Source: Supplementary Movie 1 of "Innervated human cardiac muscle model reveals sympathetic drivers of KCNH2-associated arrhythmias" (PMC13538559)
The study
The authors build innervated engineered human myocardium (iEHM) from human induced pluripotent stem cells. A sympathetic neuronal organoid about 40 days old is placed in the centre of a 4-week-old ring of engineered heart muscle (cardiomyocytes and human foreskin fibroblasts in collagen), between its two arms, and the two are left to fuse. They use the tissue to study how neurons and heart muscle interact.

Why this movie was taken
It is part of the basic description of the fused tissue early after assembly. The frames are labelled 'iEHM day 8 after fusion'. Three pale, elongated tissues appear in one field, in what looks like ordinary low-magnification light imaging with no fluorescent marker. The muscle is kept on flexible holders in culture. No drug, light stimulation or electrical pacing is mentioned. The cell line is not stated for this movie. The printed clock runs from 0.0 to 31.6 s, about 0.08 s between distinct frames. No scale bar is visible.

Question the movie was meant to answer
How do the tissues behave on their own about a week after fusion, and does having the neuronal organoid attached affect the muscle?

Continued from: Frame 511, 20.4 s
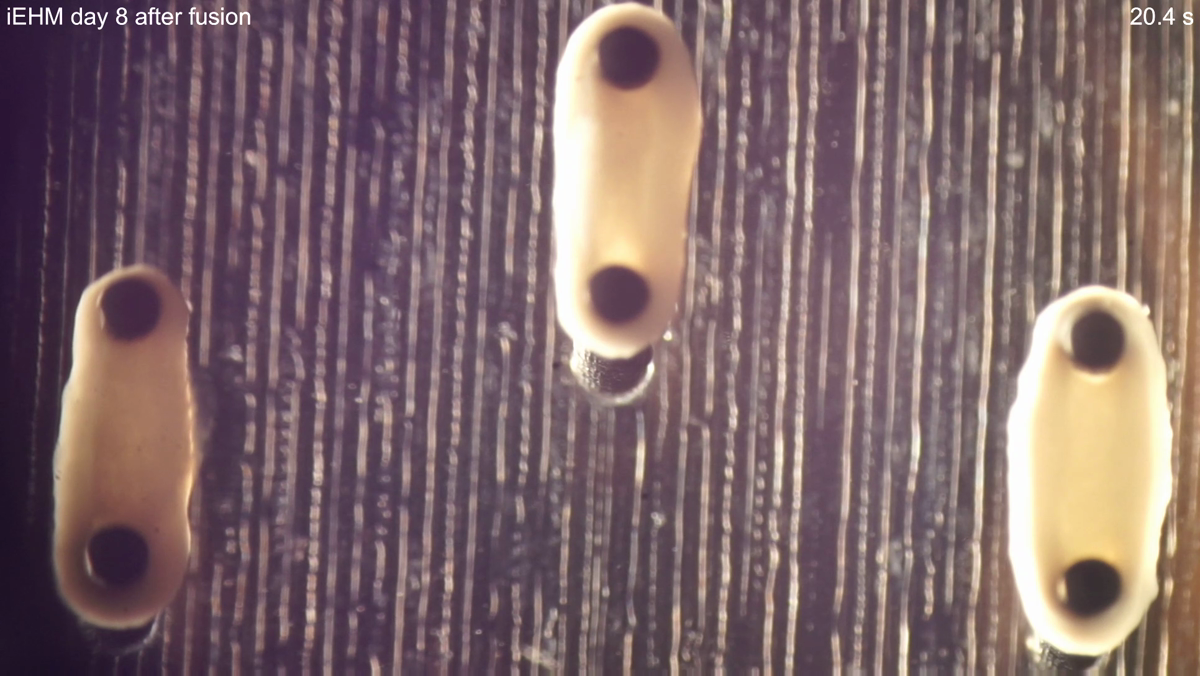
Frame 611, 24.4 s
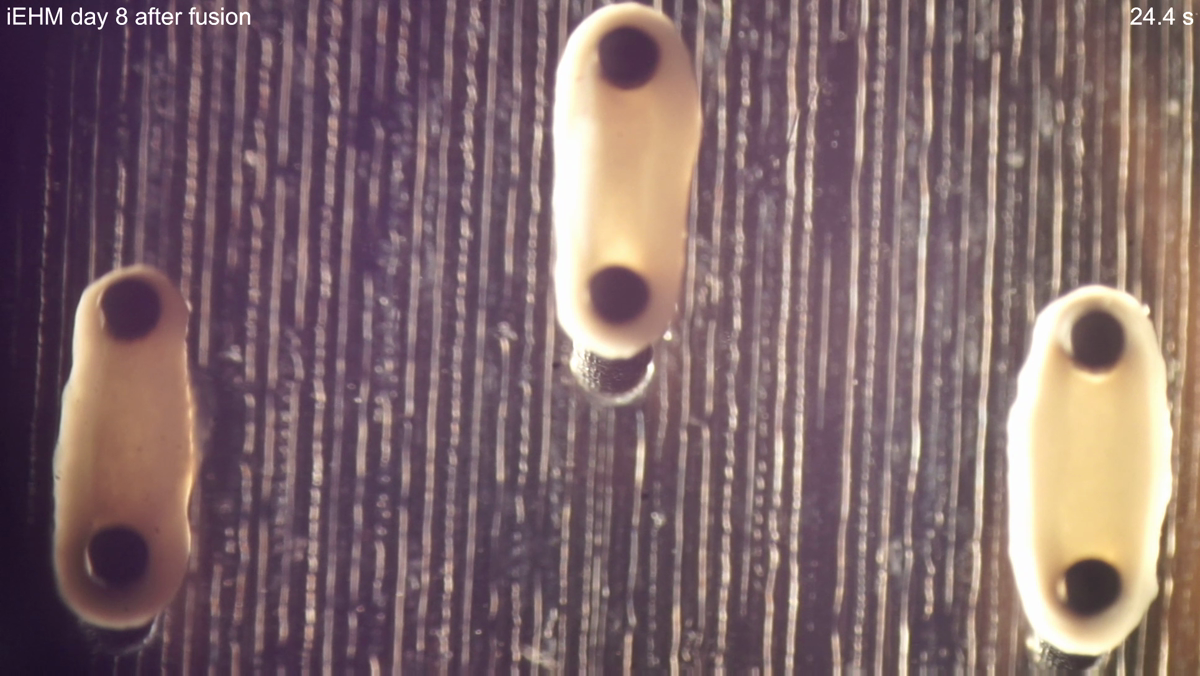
The left ring's cardiomyocytes carry on alone. Its posts draw together by about 3% at 21.0, 22.25 and 23.35 s, each time recovering within about half a second. The gaps of 1.0 to 1.2 s are its usual ones, so its pacemaker is neither pausing nor adding extra beats.

The middle ring does not contract at all, remaining at resting length through 24.4 s. By then 4.4 s have passed since its last beat peaked near 20.0 s, already beyond the 2.5 to 3.3 s gaps just before. Its pacemaking cells have therefore truly paused, perhaps because they depolarise more slowly or fail to capture the rest of the tissue. No extra beat preceded this pause, so the explanation offered for the earlier one, resetting by an early beat, does not fit here.

The right ring also rests throughout. With 4.9 s gone since its beat at 19.45 s, it too is running late against its usual 4.0 to 4.2 s. The left ring kept its rate, so no shared stop in the dish explains these delays. None of this shows neuronal input.

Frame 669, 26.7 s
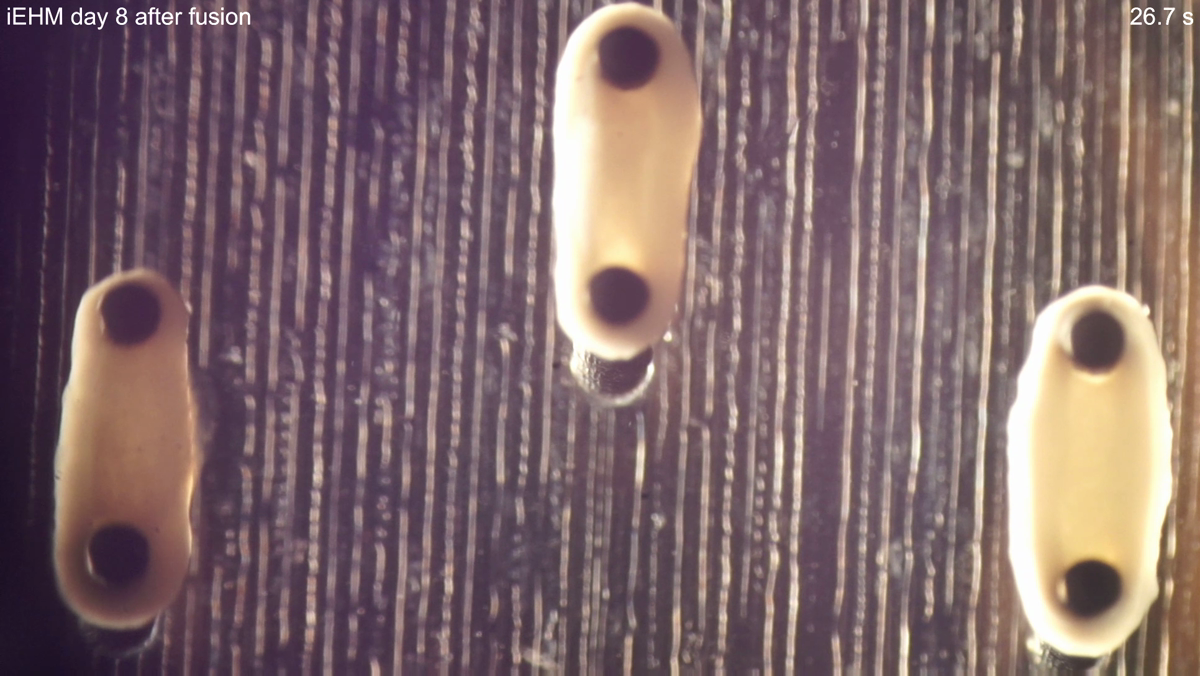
The right ring's cardiomyocytes fire after an unusually long wait. Both posts are drawn inward by nearly 4% at 24.8 s and are nearly apart by 25.0 s. This beat comes 5.3 s after the last, where its earlier intervals were 4.0 to 4.2 s, so even this regular ring can run late. The beat is no larger than before.

The left ring beats at 24.7 and 25.8 s and is contracting again at 26.7 s, about 3% short each time except for a slightly smaller middle beat. The first of these also comes a little late, 1.35 s after its predecessor, and almost coincides with the right ring's beat. The left ring starts first by about 0.1 s. A single overlap like this is expected when one tissue beats four times as often as the other, so it does not establish coupling.

The middle ring stays at resting length throughout. Its pause now approaches 7 s, although its neighbours fire, so the silence lies in this tissue's own pacemaking or conduction. The cause is not visible, and neuronal influence remains untested.

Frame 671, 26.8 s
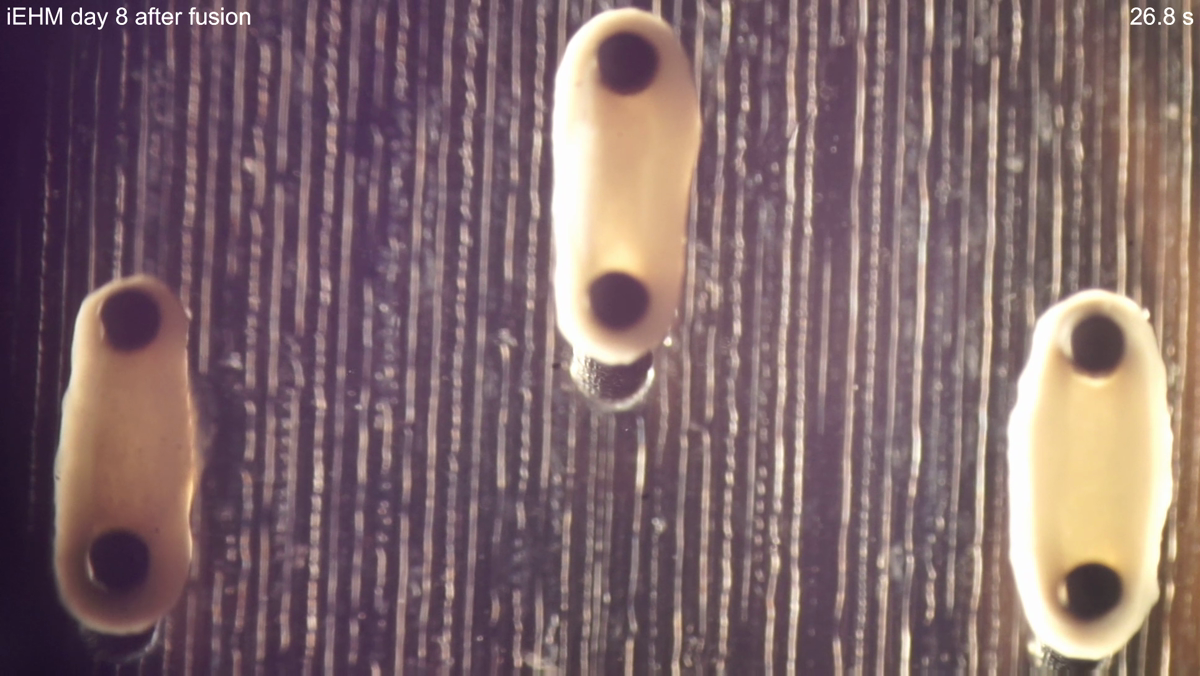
The left ring's cardiomyocytes appear to stay contracted through this 0.1 s. Its posts keep the shortened spacing they had at 26.7 s, so calcium is probably still high enough to keep cross-bridges attached, and relaxation has not visibly begun. That fits a beat lasting roughly half a second.

No tissue clearly starts a new beat. All three rings and the surface beneath them shift the same way, which points to movement of the dish, holder or camera rather than muscle. A contraction would pull each ring's two posts toward each other, but here both posts of each ring travel together and their spacing changes by no more than about 1%, within measurement error. The middle ring therefore remains at resting length and its probable pause continues, while the right ring stays relaxed. The interval adds nothing about rhythm or neuronal influence.

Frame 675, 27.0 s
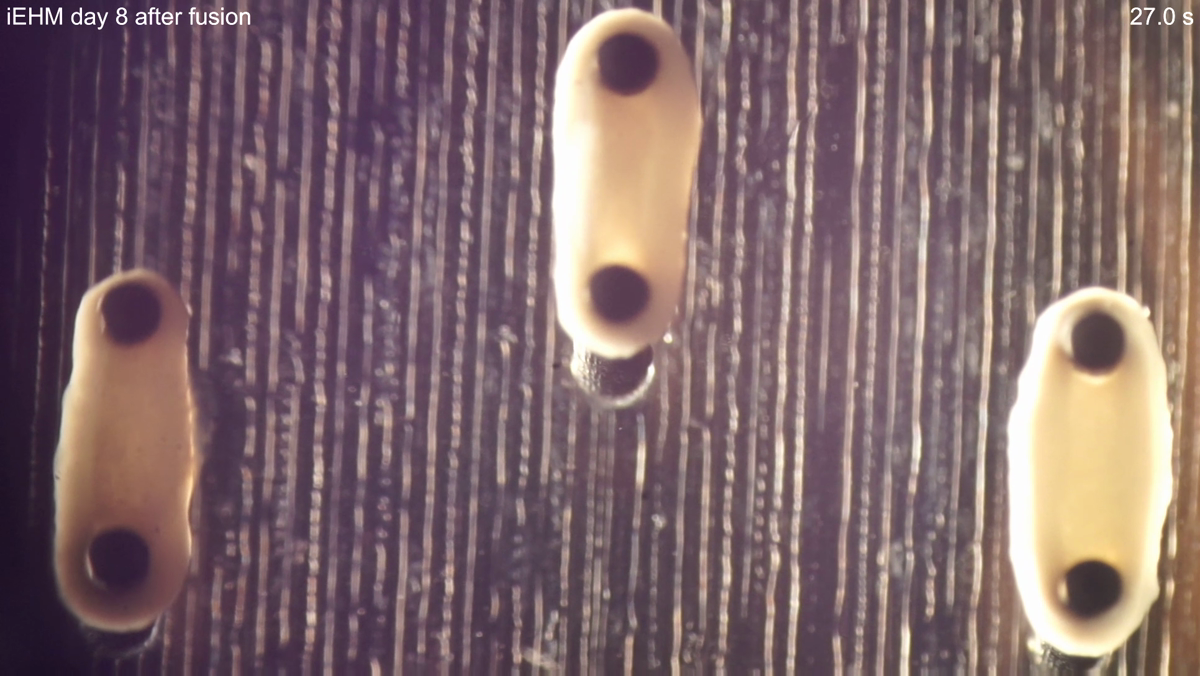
The middle ring's cardiomyocytes begin firing again, ending their pause. Its posts hold their spacing until about 26.9 s. By 27.0 s they are roughly 3% closer, with the lower post moving inward farther than the dish surface shifted and the upper post failing to follow that shift. This is therefore active shortening, probably caught early, since full beats here reached about 7%. Its previous contraction peaked near 20.0 s, so this ring has been silent for about 7 s, more than twice its usual interval. Such a late beat fits a pacemaker that drifts slowly to threshold, or impulses that failed for a time to spread.

The left ring's spacing grows by about 2% over the same moments, so its muscle is relaxing as the middle ring contracts. That opposite phase again favours separate pacemakers. The right ring stays relaxed. Neuronal influence remains untested.

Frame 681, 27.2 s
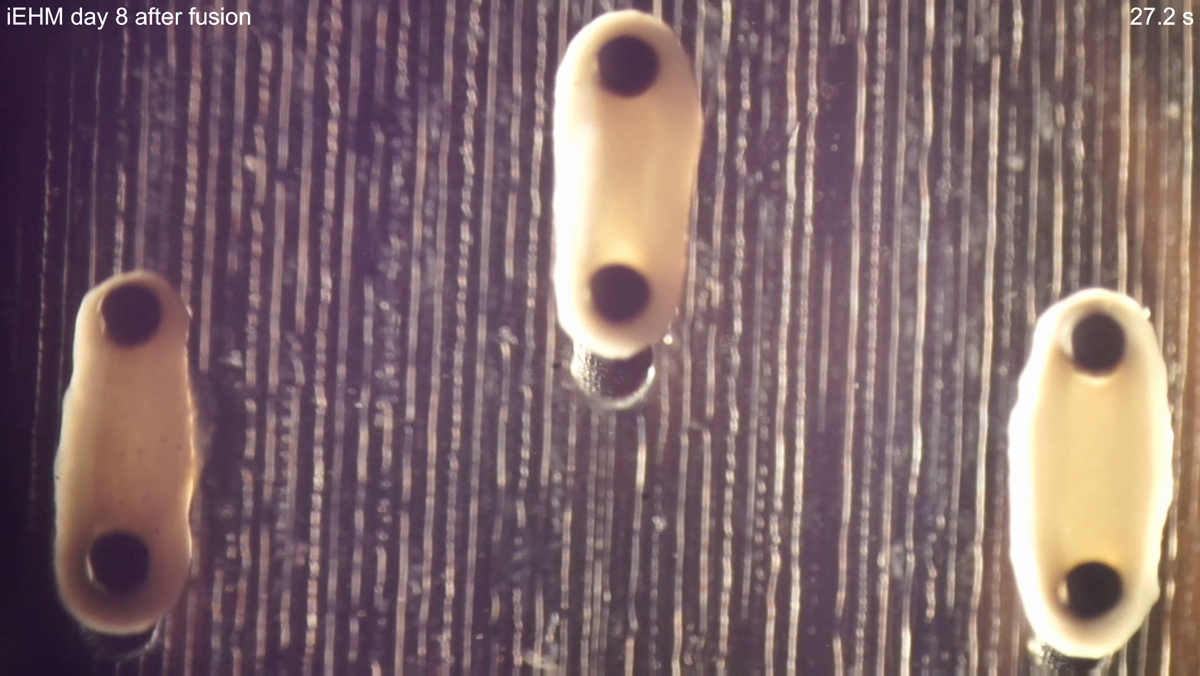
The middle ring's cardiomyocytes complete their upstroke and begin to relax, so the small shortening at 27.0 s was indeed an early stage of a full beat. The posts draw a further 3 to 4% closer almost at once and stay there until about 27.1 s. By 27.2 s they have moved most of the way back to their 27.0 s spacing, mainly through the lower post, and the slight shift of the surface beneath cannot explain that. Rapid recruitment, a hold of about 0.1 s and rapid recoil fit a calcium transient shared by cells across the ring, then clearance and cross-bridge release against bent posts.

Total shortening reaches 6 to 7%, the same as in earlier full beats. The muscle therefore did not weaken over its 7 s pause, nor did the longer rest visibly strengthen it.

The left and right rings change their spacing by no more than about 1%, so neither joins this beat. Neuronal influence remains untested.

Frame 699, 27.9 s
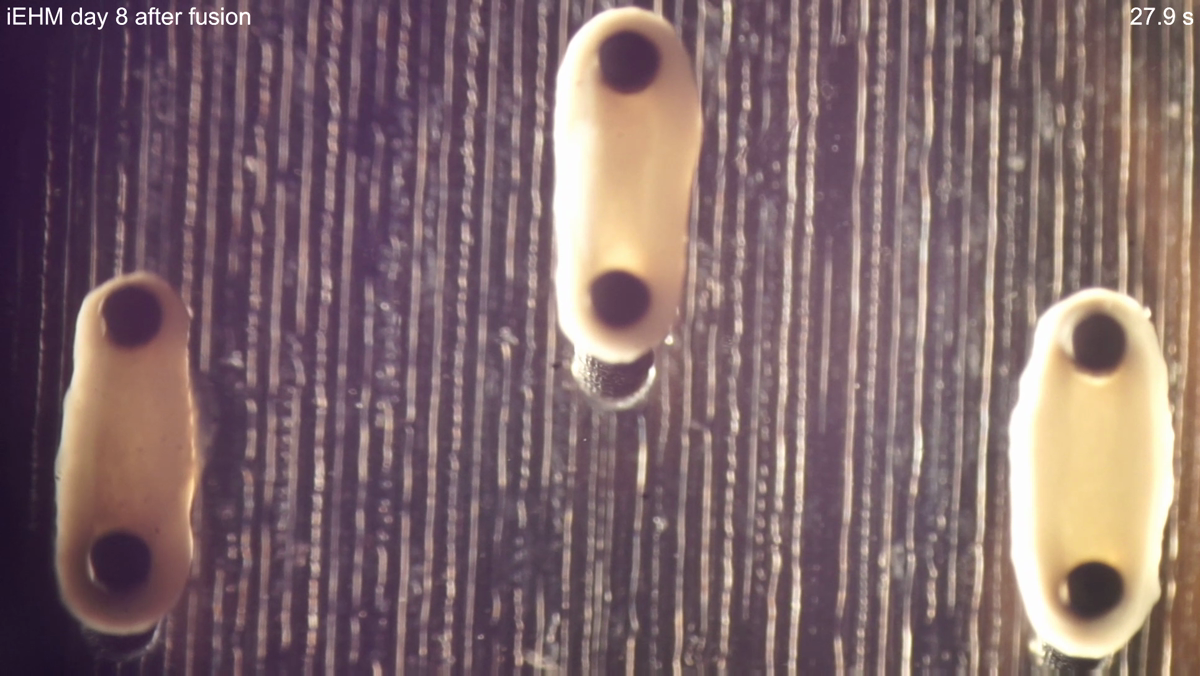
The middle ring's cardiomyocytes finish relaxing and then rest. Its lower post moves outward and its upper post settles back, widening their spacing by about 4% by 27.4 s, with no clear further change through 27.9 s. From first shortening to full re-lengthening, this beat lasted 0.4 to 0.5 s. Without a visible slow tail, calcium clearance and cross-bridge release seem to finish quickly, helped by post recoil.

This ring stays quiet past the roughly 0.6 s delay at which its extra beat followed near 3.7 s, so early re-firing does not follow every contraction. The earlier extra beat probably came from an occasional trigger or a second pacemaking site.

The left ring fires again meanwhile. Its posts draw together from about 27.6 s, reach roughly 3% shortening near 27.75 s and have nearly recovered by 27.9 s. That is about 1 s after its previous beat, so the middle ring's contraction in between neither triggered nor delayed it. The right ring remains relaxed. Nothing here reveals neuronal influence.

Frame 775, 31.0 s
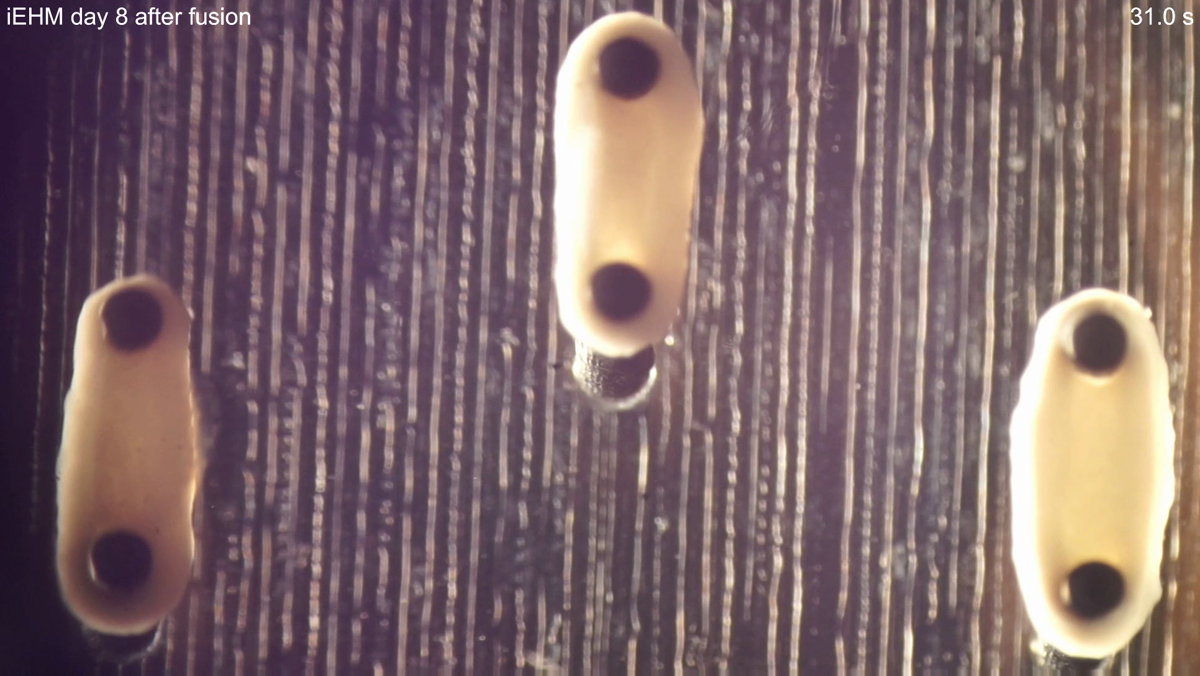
The middle ring's cardiomyocytes fire again without pacing. This ring rests from 28.0 s until about 30.8 s, then both posts are drawn inward, by nearly 6% at 31.0 s. The beat comes 3.9 s after the one near 27.1 s, so its pacemaking is quicker than during the 7 s pause but still slow and uneven, while shortening is maintained.

The right ring beats by itself at 29.0 s, shortening by about 3.5% and recovering by about 29.3 s. It does so 4.2 s after its beat at 24.8 s, so its usual interval has returned after the single long one.

The left ring beats at about 28.7, 29.8 and 30.9 s, shortening by about 3% each time. Its last beat overlaps the start of the middle ring's, but it peaks slightly earlier and lies at the ring's ordinary spacing, so nothing suggests that one triggered the other. Each tissue's timing still fits its own pacemaker, and neuronal influence remains untested.

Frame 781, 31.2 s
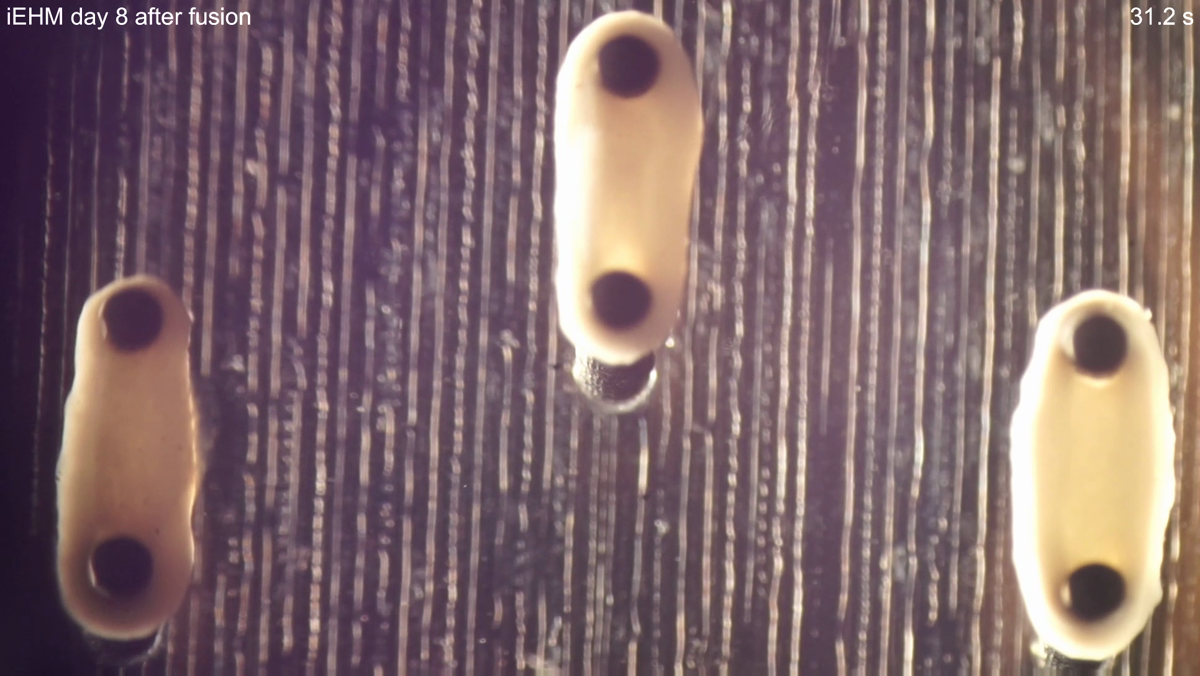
The middle ring's cardiomyocytes finish contracting and then relax. The ring is still shortening at 31.0 s, peaks at about 7% a moment later, begins to lengthen by 31.1 s and recovers most of its length by 31.2 s. The spacing between its posts widens by 5 to 6% from that peak, which shows re-lengthening even though the dish surface shifts slightly under all the tissues. A sharp peak followed by rapid lengthening again fits calcium falling and cross-bridges releasing nearly together, with post recoil speeding the return.

The left ring also re-lengthens, by about 2.5%, and is back at rest just after 31.0 s. It peaked and began to relax roughly 0.1 to 0.2 s before the middle ring, so the two beats overlap without being simultaneous. Because this ring beats about once every 1.1 s, such overlaps are expected by chance.

The right ring remains relaxed and joins neither beat. The overlap does not show neuronal influence.

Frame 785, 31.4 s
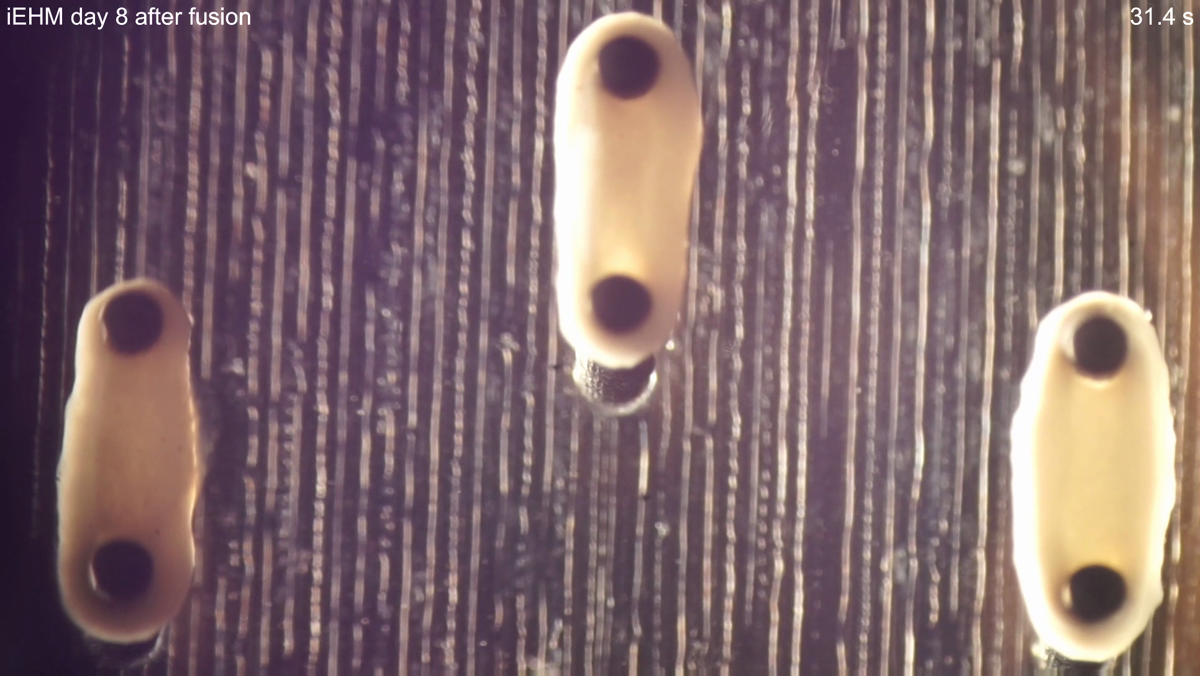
The middle ring's muscle has all but finished relaxing and is settling into rest. Its posts move apart by no more than about 1% after the roughly 5% recovery seen by 31.2 s. Most of the re-lengthening was therefore over within a few tenths of a second, without an obvious slow tail, as after the 27 s beat. This suggests that calcium has fallen far enough for most cross-bridges to release and that the post springs have largely recoiled.

The left ring's spacing also changes by only about 1%, within measurement error, and the right ring stays relaxed. All three tissues drift slightly together with the surface beneath them, so this shared movement is not contraction.

No ring visibly starts a new beat. It is still too soon after the middle ring's contraction to exclude an early extra beat like the one near 3.8 s, and this brief rest says nothing about neuronal influence.

